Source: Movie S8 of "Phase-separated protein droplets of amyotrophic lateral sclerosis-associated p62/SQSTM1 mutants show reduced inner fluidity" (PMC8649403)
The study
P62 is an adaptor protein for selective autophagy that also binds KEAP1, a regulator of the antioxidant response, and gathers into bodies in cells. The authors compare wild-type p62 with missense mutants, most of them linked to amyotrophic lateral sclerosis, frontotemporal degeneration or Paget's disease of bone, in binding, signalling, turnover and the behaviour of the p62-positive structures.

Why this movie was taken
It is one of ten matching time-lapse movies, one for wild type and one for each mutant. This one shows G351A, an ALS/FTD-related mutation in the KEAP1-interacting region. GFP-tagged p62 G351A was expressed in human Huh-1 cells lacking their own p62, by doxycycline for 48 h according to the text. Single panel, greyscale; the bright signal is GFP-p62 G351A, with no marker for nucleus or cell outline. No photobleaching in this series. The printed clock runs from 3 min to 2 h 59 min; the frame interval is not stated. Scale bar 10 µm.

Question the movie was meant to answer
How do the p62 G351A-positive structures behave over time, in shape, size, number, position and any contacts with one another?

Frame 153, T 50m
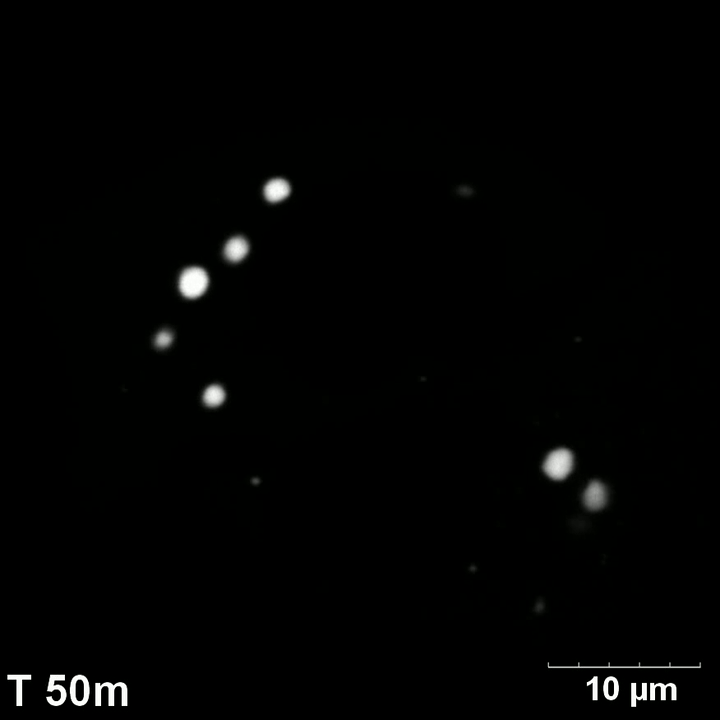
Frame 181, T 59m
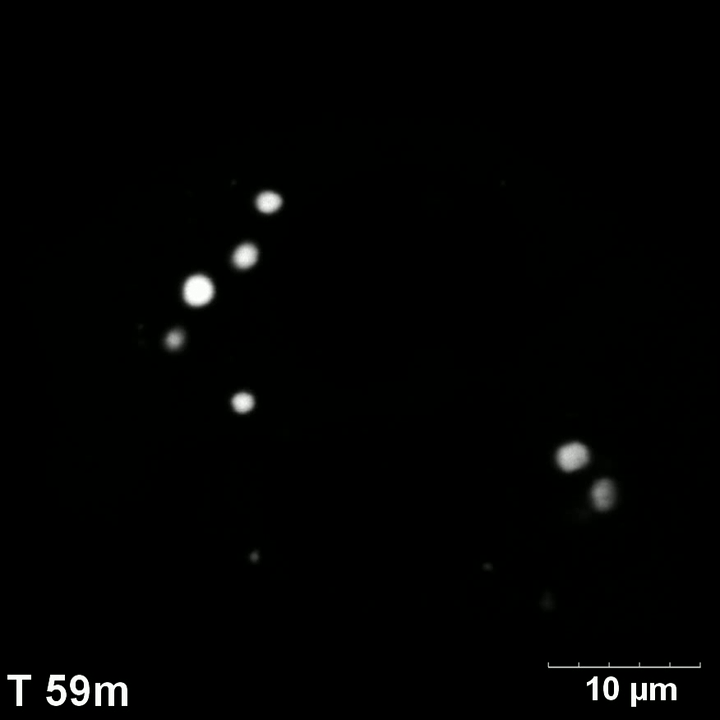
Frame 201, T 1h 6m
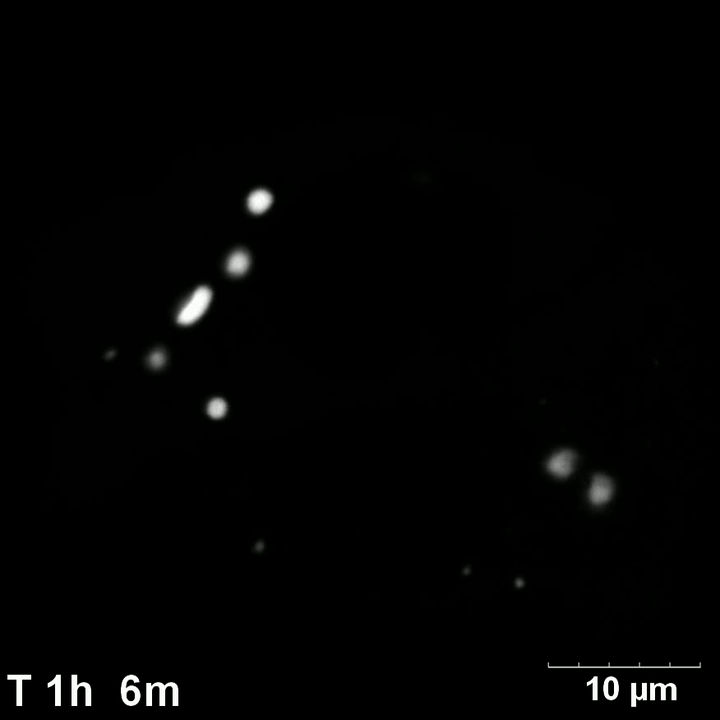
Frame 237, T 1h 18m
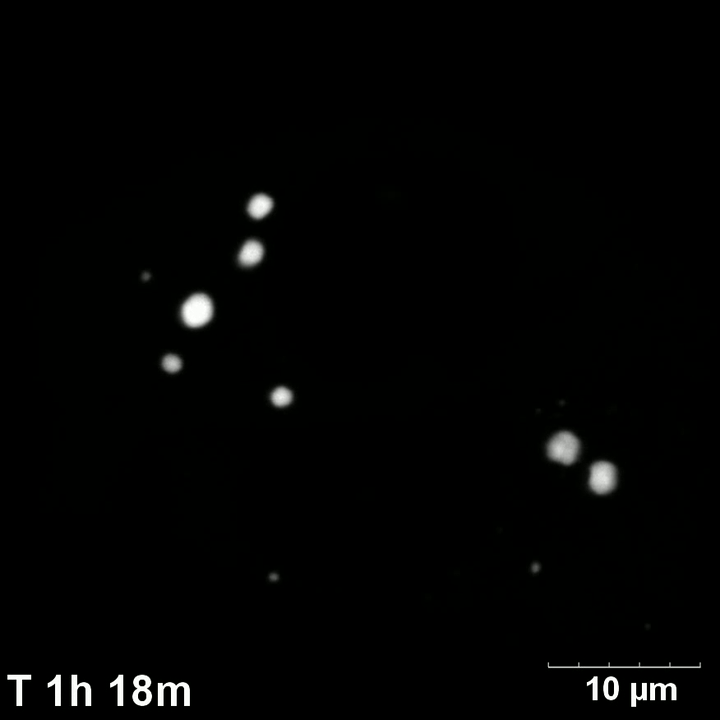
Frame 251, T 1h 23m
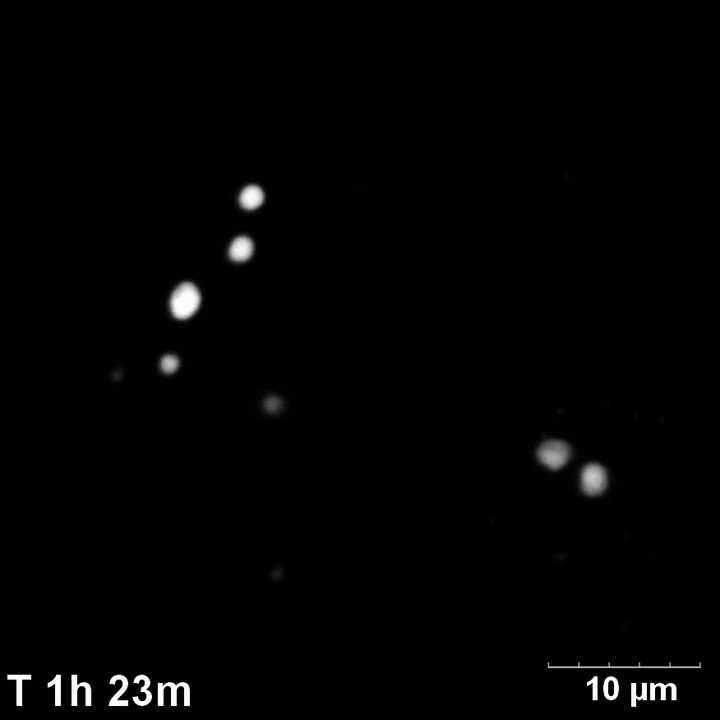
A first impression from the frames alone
The rod and dumbbell look too thin to hold the body's volume, suggesting a flattened slab seen edge-on. Seen: a round body about 2.1 µm across becomes a rod about 3 by 1.2 µm, then a dumbbell about 3.6 µm long with a narrow neck, and recovers to about its old size without splitting. Inference: a cylinder-like rod of those dimensions would hold only about 60% of the original sphere's volume, yet the later recovery argues against loss of material. The missing volume is probably hidden in depth, roughly 2.5 µm if the rod is treated as an ellipsoid. That favours lateral squeezing between two surfaces, for example the nucleus and an organelle or membrane, over end-to-end pulling, which would make a thin thread. The rod lies along the row, roughly tangential to the nucleus, so shear beside a turning nucleus is another possibility. Brightness looks saturated, so intensity cannot settle this from the display.

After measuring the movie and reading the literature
A p62 droplet is briefly pressed flat
A round droplet of mutant p62 protein turns for about ten minutes into a rod too thin to hold its volume unless it is deeper than it is wide, then rounds up again without breaking; a droplet of a second p62 mutant shows the same, and what presses on them was not visible.

What presses on the droplet is untested: no membrane, nucleus or filament is labelled and there is no depth series. What is seen is the change of shape, in one body here and one in another mutant.

At about 1 h 5 min a round p62 body some 2 µm across becomes, in about two minutes, a slightly concave rod of 3.1 by 1.2 µm. It then looks like a 3.4-3.6 µm dumbbell, and by frame 225 is a short oval again, without splitting.

Is the rod too thin? Summed as circular slices, it holds 2.2 µm3 against 4.0 before and after. The first reader thought saturation blocked a brightness test, but the extent of saturation is itself a depth gauge. Round bodies as narrow as the rod hardly saturate; the rod saturates over 27-33% of its area, like bodies of 1.7-2.0 µm. In all 12 blur settings that fit this cell's round bodies, a circular rod gives at most 4%; nine reproduce both rod frames with a depth of about 1.7-2.3 µm, three do not for frame 200 at any tested depth. Equal p62 concentration among bodies is assumed.

The T350A movie gives a test with almost no clipping. A body at the tip of the dark, nucleus-like area is a 2.26 by 0.98 µm rod at frame 81 and round by frame 105. Its circular-slice volume is 52% of the later value, its total signal 85%, and its peak is 221 against 151 for other round bodies of that width. So 2 of 2 tested rods are deeper than wide. This body was already oval when recording began.

How it happens is less clear. The rod here is concave on its upper-left side, with a dim skirt widening from 0.21 to 0.35 and 0.47 µm mainly there, suggesting pressure from one side. A wild-type body is dented similarly, but does not show the volume deficit, and the T350A rod has no clear one-sided skirt. One-sided pressing is therefore an inference for single bodies. An already flat body turning edge-on is not excluded.

The dumbbell should not be read as a second mechanical stage. Both neighbours sharpen between frames 206 and 207, so the plane moved; saturation there drops to 8-18%, and the depth argument does not apply.

No wider group can be claimed: the deficit is found in 2 of 4 movies, not in wild type, and the K344E candidate was a touching pair. The paper reports movement, fusion, fixed-cell circularity and FRAP; Fig. S3 shows irregular droplets without comment. Soft p62 gels with vesicles beside them are known; the timed flattening with a depth estimate is what is left as new.

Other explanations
1. Circular rod pulled end to end: about 8%. Against: 12 of 12 fits and the S10 peak. Survives only if these bodies hold denser p62 than their neighbours; in S10 the body's own round-state peak is about 10 grey levels above other round bodies of equal width, far less than the gap of about 70 for the rod.

2. Focus shift alone: under 5% for the rod, since neighbours hold 202-227 through frames 192-204 and refocusing a sphere cannot lengthen it. Focus does contaminate the DUMBBELL: between frames 206 and 207 the upper neighbour goes 243 to 255 and the lower 152 to 195, so it is partly a different optical section.

3. Reversible p62 loss: under 5%; S10 keeps about 79-88% of its in-plane total at frames 78-81 when circular volume is 47-52%.

4. An already flat body turning edge-on: about 10%. For: it would also give a thin, bright rod, and no depth series excludes it. Against: in S8 the outline becomes concave and necked, and the body was about 2 µm round for over 50 frames before.

5. Nuclear shear, or pressing between nucleus and membrane: cannot tell; the S10 rod lies at the tip of the dark, nucleus-like area, but neither structure is labelled.

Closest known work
Nearest opened: PMC7782522 (passages). GFP-p62 bodies in Huh-1 cells are gel-like, round or elliptical, moving and fusing, with vesicles and phagophores in or beside them by EM. Same bodies and cell line. Left as new: a timed squeeze and recovery with a depth estimate, in 2 bodies.

PMC10785658 (opened, passages): hypothesis of 'dipping contacts' between organelles and condensates; general idea of contact, no p62 time course in what was read.

PMC10191439 (opened, passages): live stress granules have irregular non-spherical base shapes and bending rigidity; another condensate, small fluctuations.

PMC9106579 (abstract only): stress granules adhere to microtubules. PMC11574277 (abstract only): sheet-like OPTN/NDP52 condensates on damaged mitochondria. PMC10643672 (abstract only): ATG9/ATG16L1 vesicles gather round p62 bodies, a candidate for the unseen object.

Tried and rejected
First track followed the wrong body (numbers not used). The first volume script returned nothing, repeated as checks. Integrated intensity in S8 set aside because the core is clipped.

Automatic census: S8 one hit (this event), S1 zero, S10 three, S5 one. Checked: S5 hit rejected as a touching pair; S10 frame-81 hit is a true rod that rounds up; S10 frame-138 hit elongates and is compact by 156, but beside a large neighbour and not tested for depth; S10 frame-95 hit not inspected. The census misses the S1 dent, so zero for S1 is not absence.

Against a repeat in wild type: in S1 the circular-section volume only falls from about 5.8 to 4.75 (81%) and then rises to 9.1 as the lit area itself changes; saturated area stays about 0.34 and later falls. That body supports one-sided denting by eye, not the volume deficit.

An earlier version quoted a blur setting that would allow a circular rod; it fits the round bodies poorly (rms 20) and is not among the 12 good fits.

